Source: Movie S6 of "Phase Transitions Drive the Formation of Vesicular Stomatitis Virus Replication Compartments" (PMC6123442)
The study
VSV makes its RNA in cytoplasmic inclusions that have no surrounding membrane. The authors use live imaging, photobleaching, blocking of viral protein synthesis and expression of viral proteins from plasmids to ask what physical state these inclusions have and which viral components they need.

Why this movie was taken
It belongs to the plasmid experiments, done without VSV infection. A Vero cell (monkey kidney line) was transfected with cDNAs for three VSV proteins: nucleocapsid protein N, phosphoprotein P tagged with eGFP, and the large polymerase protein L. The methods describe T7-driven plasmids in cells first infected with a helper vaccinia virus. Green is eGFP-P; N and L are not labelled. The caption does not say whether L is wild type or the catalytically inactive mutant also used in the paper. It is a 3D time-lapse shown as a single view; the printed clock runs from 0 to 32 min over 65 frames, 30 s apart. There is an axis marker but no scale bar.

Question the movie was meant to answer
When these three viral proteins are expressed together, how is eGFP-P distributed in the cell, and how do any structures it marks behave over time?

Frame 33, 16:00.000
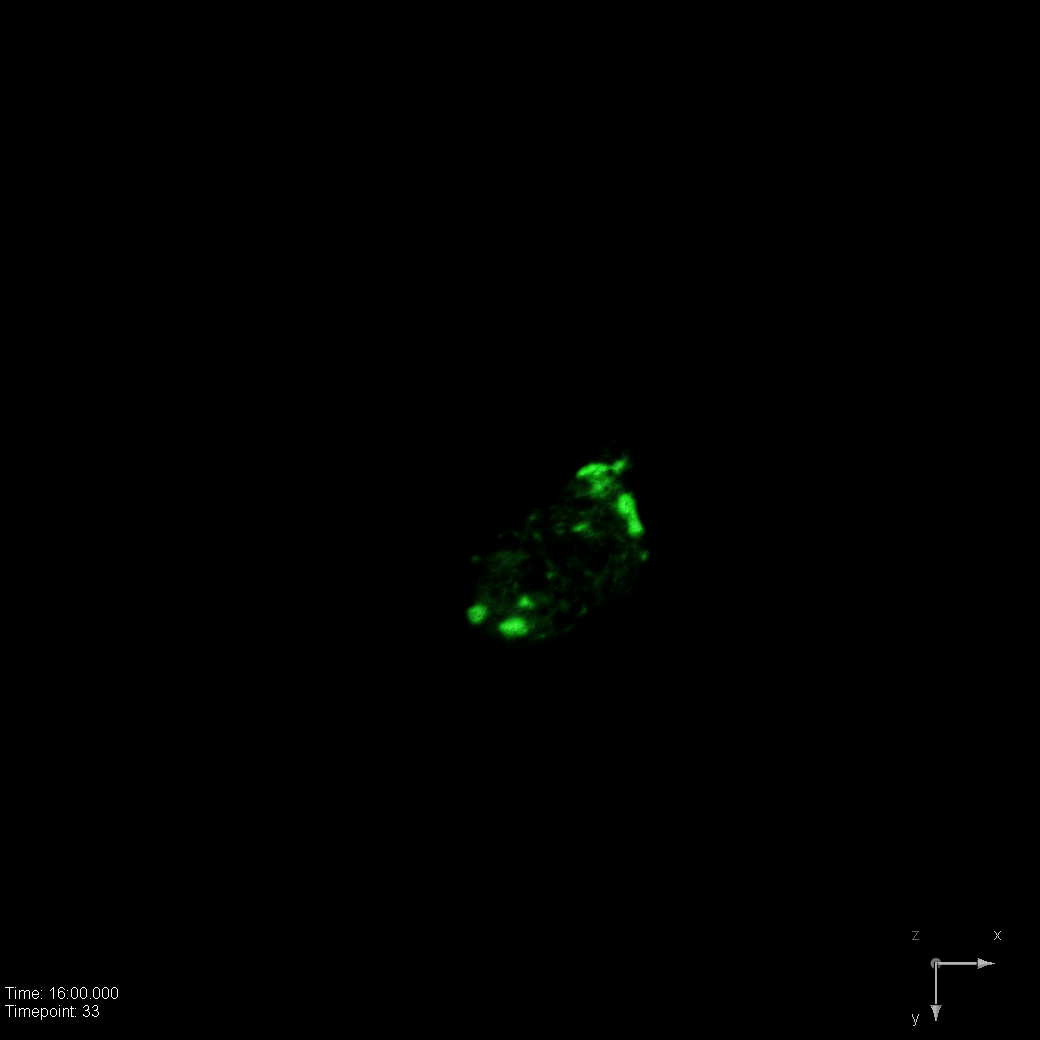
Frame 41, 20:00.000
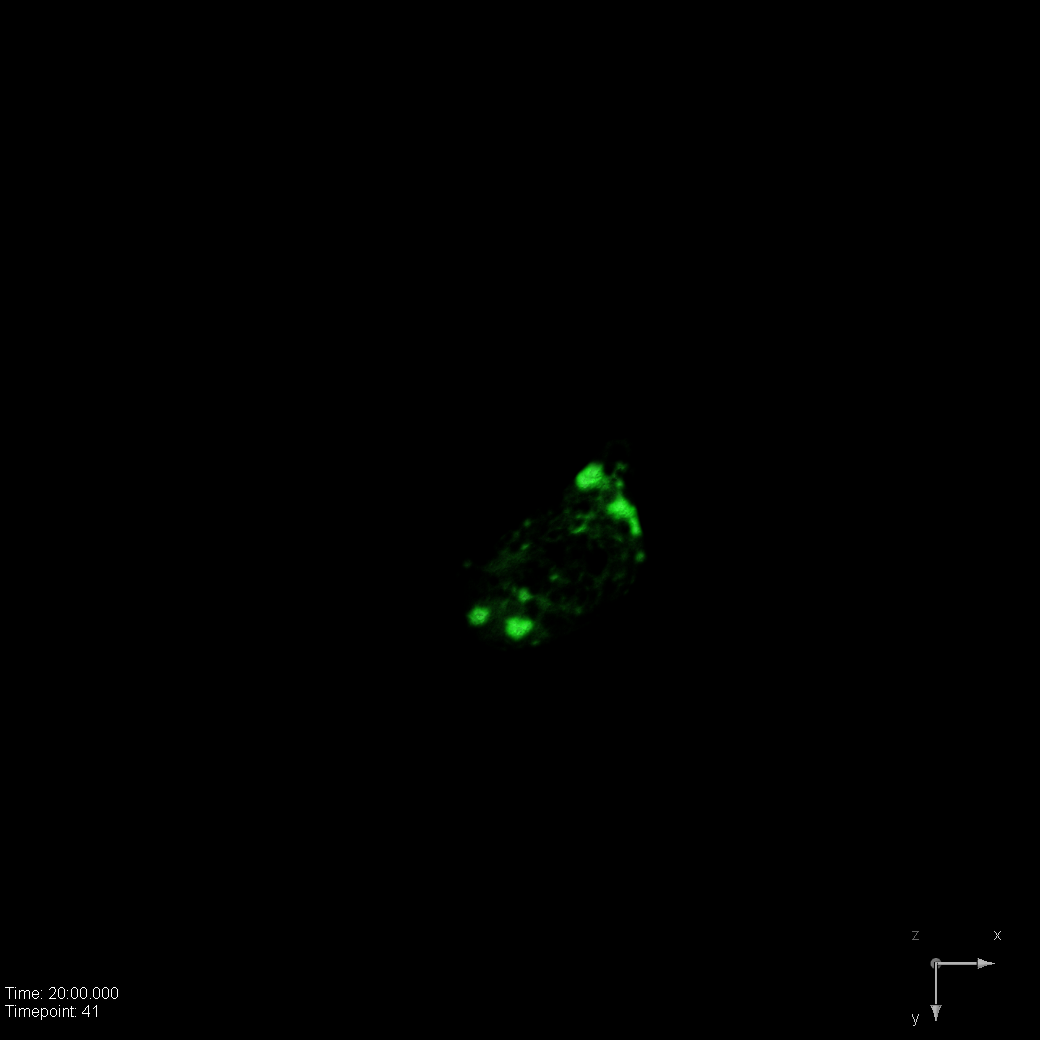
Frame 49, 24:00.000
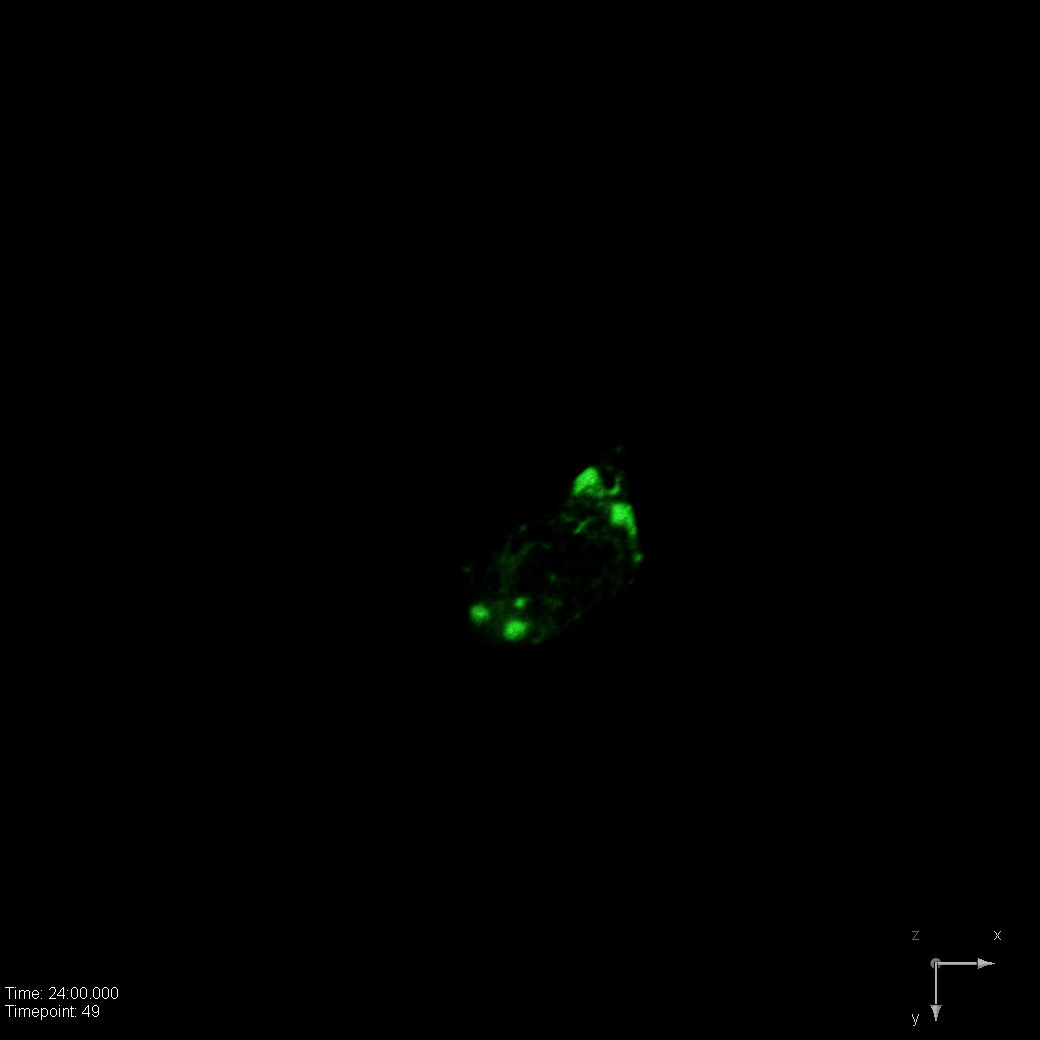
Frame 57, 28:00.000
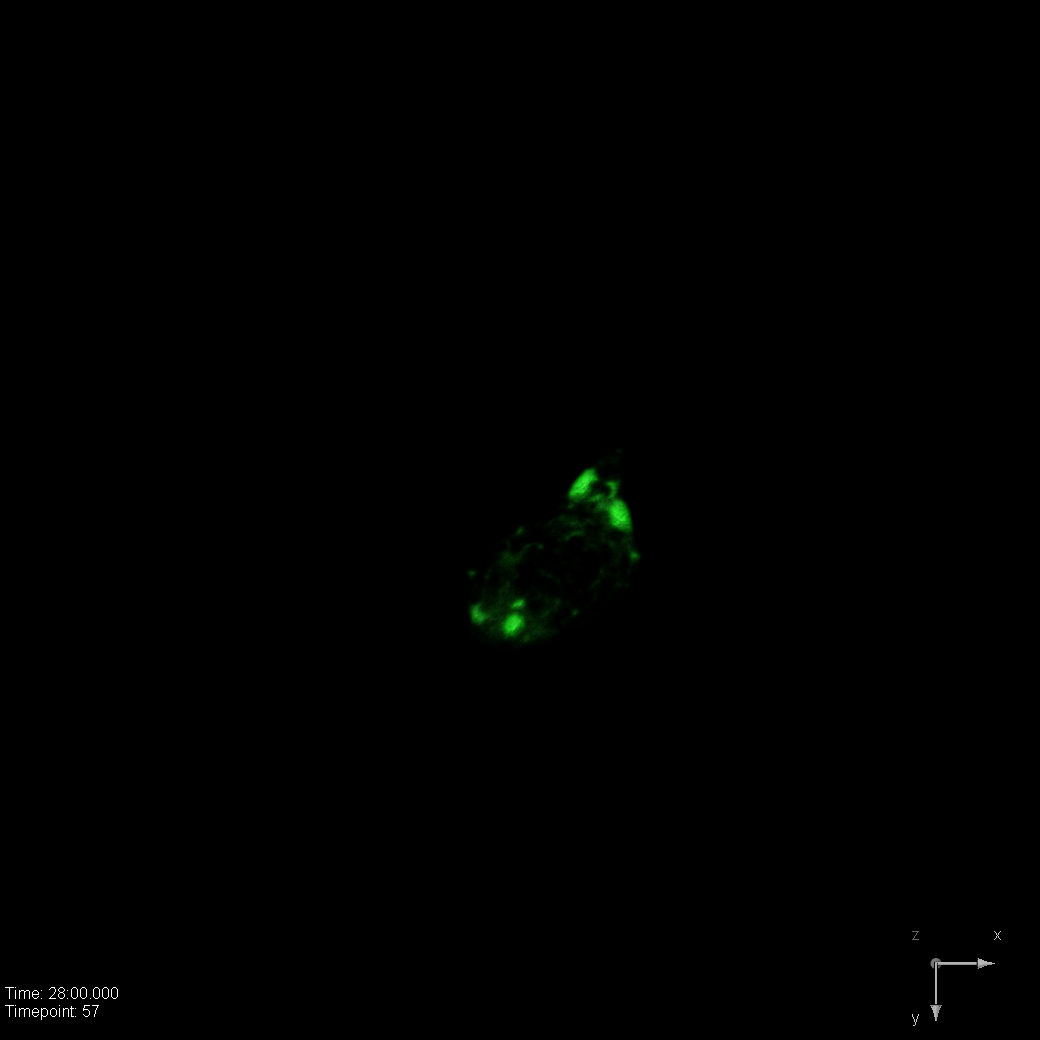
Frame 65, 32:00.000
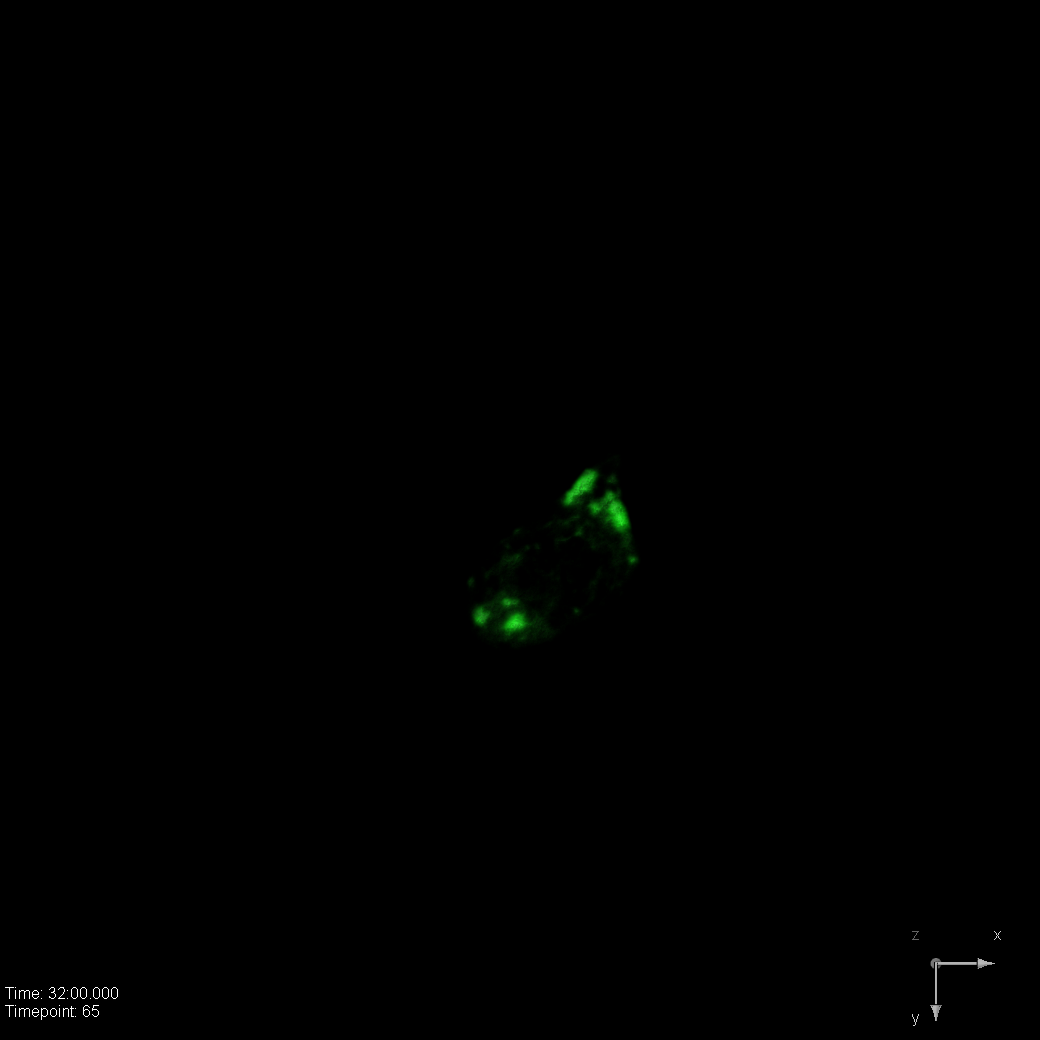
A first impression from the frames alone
A diffuse eGFP-P haze becomes apparent around the blunt-end bodies as they dim and lose sharp edges. Seen: early on, the blunt-end bodies sit in a fine mesh with dark gaps. From about 20:00-24:00 a smooth glow fills the space between and beside them, and by 28:00-32:00 it extends beyond the larger body while the bodies dim and their edges soften. The mesh elsewhere keeps fading, so bleaching alone should not leave a relatively stronger haze here. Inference: P may be leaving the condensed phase (partial dissolution or loss of N/L contacts), or the blunt end may be thickening or rounding up and adding out-of-focus light. The notes record the dimming but not the haze. Local dissolution would differ from plain bleaching and would support reversible assembly.

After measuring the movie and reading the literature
Glow around viral droplets outlasts the cell's fading
In one cell making three VSV proteins, a soft glow beside two of three protein droplets at one end held or gained brightness for several minutes while the cell faded, but those droplets lost no more protein signal than droplets without such a glow, so release from the droplets is not shown.

What could not be shown comes first. Saying that P leaves the bodies needs an excess loss from them and a matching gain beside them in raw 3D stacks. The stacks are not available. The loss test, as far as a display movie permits, came out against: with each body measured relative to its own peak, the two large blunt-end bodies lost 25% and 35% of their signal and the two pointed-end bodies 27% and 33% (frames 37-41 to 53-57).

What is seen, in one cell: P made with N and L gathers in dense bodies at both ends, joined by a dim mesh. While the whole cell faded by 24% and the right-hand mesh by 55%, the blunt-end haze did not fade. Body by body, the surrounding glow rose clearly around one of three blunt bodies (20.5 to 27.7), slightly around a second (14.4 to 16.3), and not around the third. At the pointed end it fell around one body and was mixed around the other. Bleaching cannot raise an absolute value.

The glow is not new. It was brighter in the first frames, dipped, recovered slightly, and faded again after about frame 57. In a strict area untouched by late bodies the rise is only 7.7 to 8.4. Dark gaps at the blunt end closed only briefly. Edges softened in the big body, not in the left one, and also in a pointed-end body.

Fading correction changes the balance. Against whole-cell fading, the blunt bodies lose nothing; against the brightest pointed-end material they lose about a fifth while the haze gains about a tenth. Clipped black levels leave both corrections uncertain.

My preferred reading is inference: P-rich cytoplasm already present is rearranged or thickened around these bodies as the cell changes shape. A smooth strand joins the haze and the tail retracts. Unbound P should spread through the cell in seconds, judging by rabies P. But the blunt outline hardly moves, no inflow was tracked, and focus change remains a serious rival.

The paper does not report it. It plots diffuse P falling as inclusions form in infected cells and exchange with the surroundings, and its other N-P-L sequence shows fusion. The nearest known result is rabies inclusions dissolving under osmotic shock. Movies S1 and S2 cannot test the haze. A small, unreplicated, local change is what remains.

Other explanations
(a) Local dissolution of the blunt bodies, about 12%. Needed tests: excess body loss there, and matching gain in volume-integrated raw stacks. First test came out against: area x mean from a check (half-peak cut, frames 37-41 to 53-57) gives big -25%, left -35%, pointed A -27%, pointed B -33%, i.e. 0 of 2 large blunt bodies clearly exceed the 2 pointed bodies. With whole-cell fading as reference, blunt bodies lose nothing (154k to 151k, threshold 80). For it: with brightest pointed-end pixels as reference they lose about a fifth (154k to 122k) as haze gains about a tenth (70k to 78k), and adding back an assumed clipped offset of 8 gives body share 0.223 to 0.206, haze 0.084 to 0.119. Peak of the left body falls most (197 to 153). Second test cannot be run: no raw stack.
(b) Axial movement or focus, about 25%. For: big body and pointed B soften. Against: left body does not soften; plain 2D blur of earlier frames gives 22-25 between bodies and 9-12 above, against 35 and 23 seen, but body motion also affects those spots, and 2D blur is not a 3D test.
(c) Bleaching, clipping and mask shrinkage only, about 8%. For: the rise is small and threshold-dependent. Against: the big body's ring rises in absolute units with a self-scaled mask.

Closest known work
PMC5498545 (passages read), nearest: rabies Negri bodies vanish within minutes of hypotonic shock and re-form in 10-15 min. Same: a rhabdovirus condensate losing tagged P to the cytoplasm. Differs: imposed shock, infected cells, complete. PMC9767369 (passages read): N and P levels in dense and dilute phases in a rabies plasmid system; static. PMC6123442 (source, read): diffuse P falling as inclusions form, exchange by FRAP, dissolution on blocking viral protein synthesis. PMC5425256 (abstract and highlights read): vaccinia causes cell contraction from 2 h, a possible but untested cause of shape change here. PMC2891829, PMC10939199 (passages read): no spontaneous haze in those passages. Left as new: only an unreplicated local, slight rise of diffuse P in one cell.

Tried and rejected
The first automatic cell outline collapsed after about frame 49, so its late values in a check were discarded. Display saturation: colour map smooth to green 250, no plateau. Step-to-step body/haze correlation (-0.62) not used: pixels swap between masks. Patch-centroid tracking uninformative. In a check the small body's mask merges with the big one at times (area 160 to 459 at 35%), so its late values are weak. S1/S2 unusable as controls. My first draft's 'cannot tell' was changed to 'not supported' after a check.

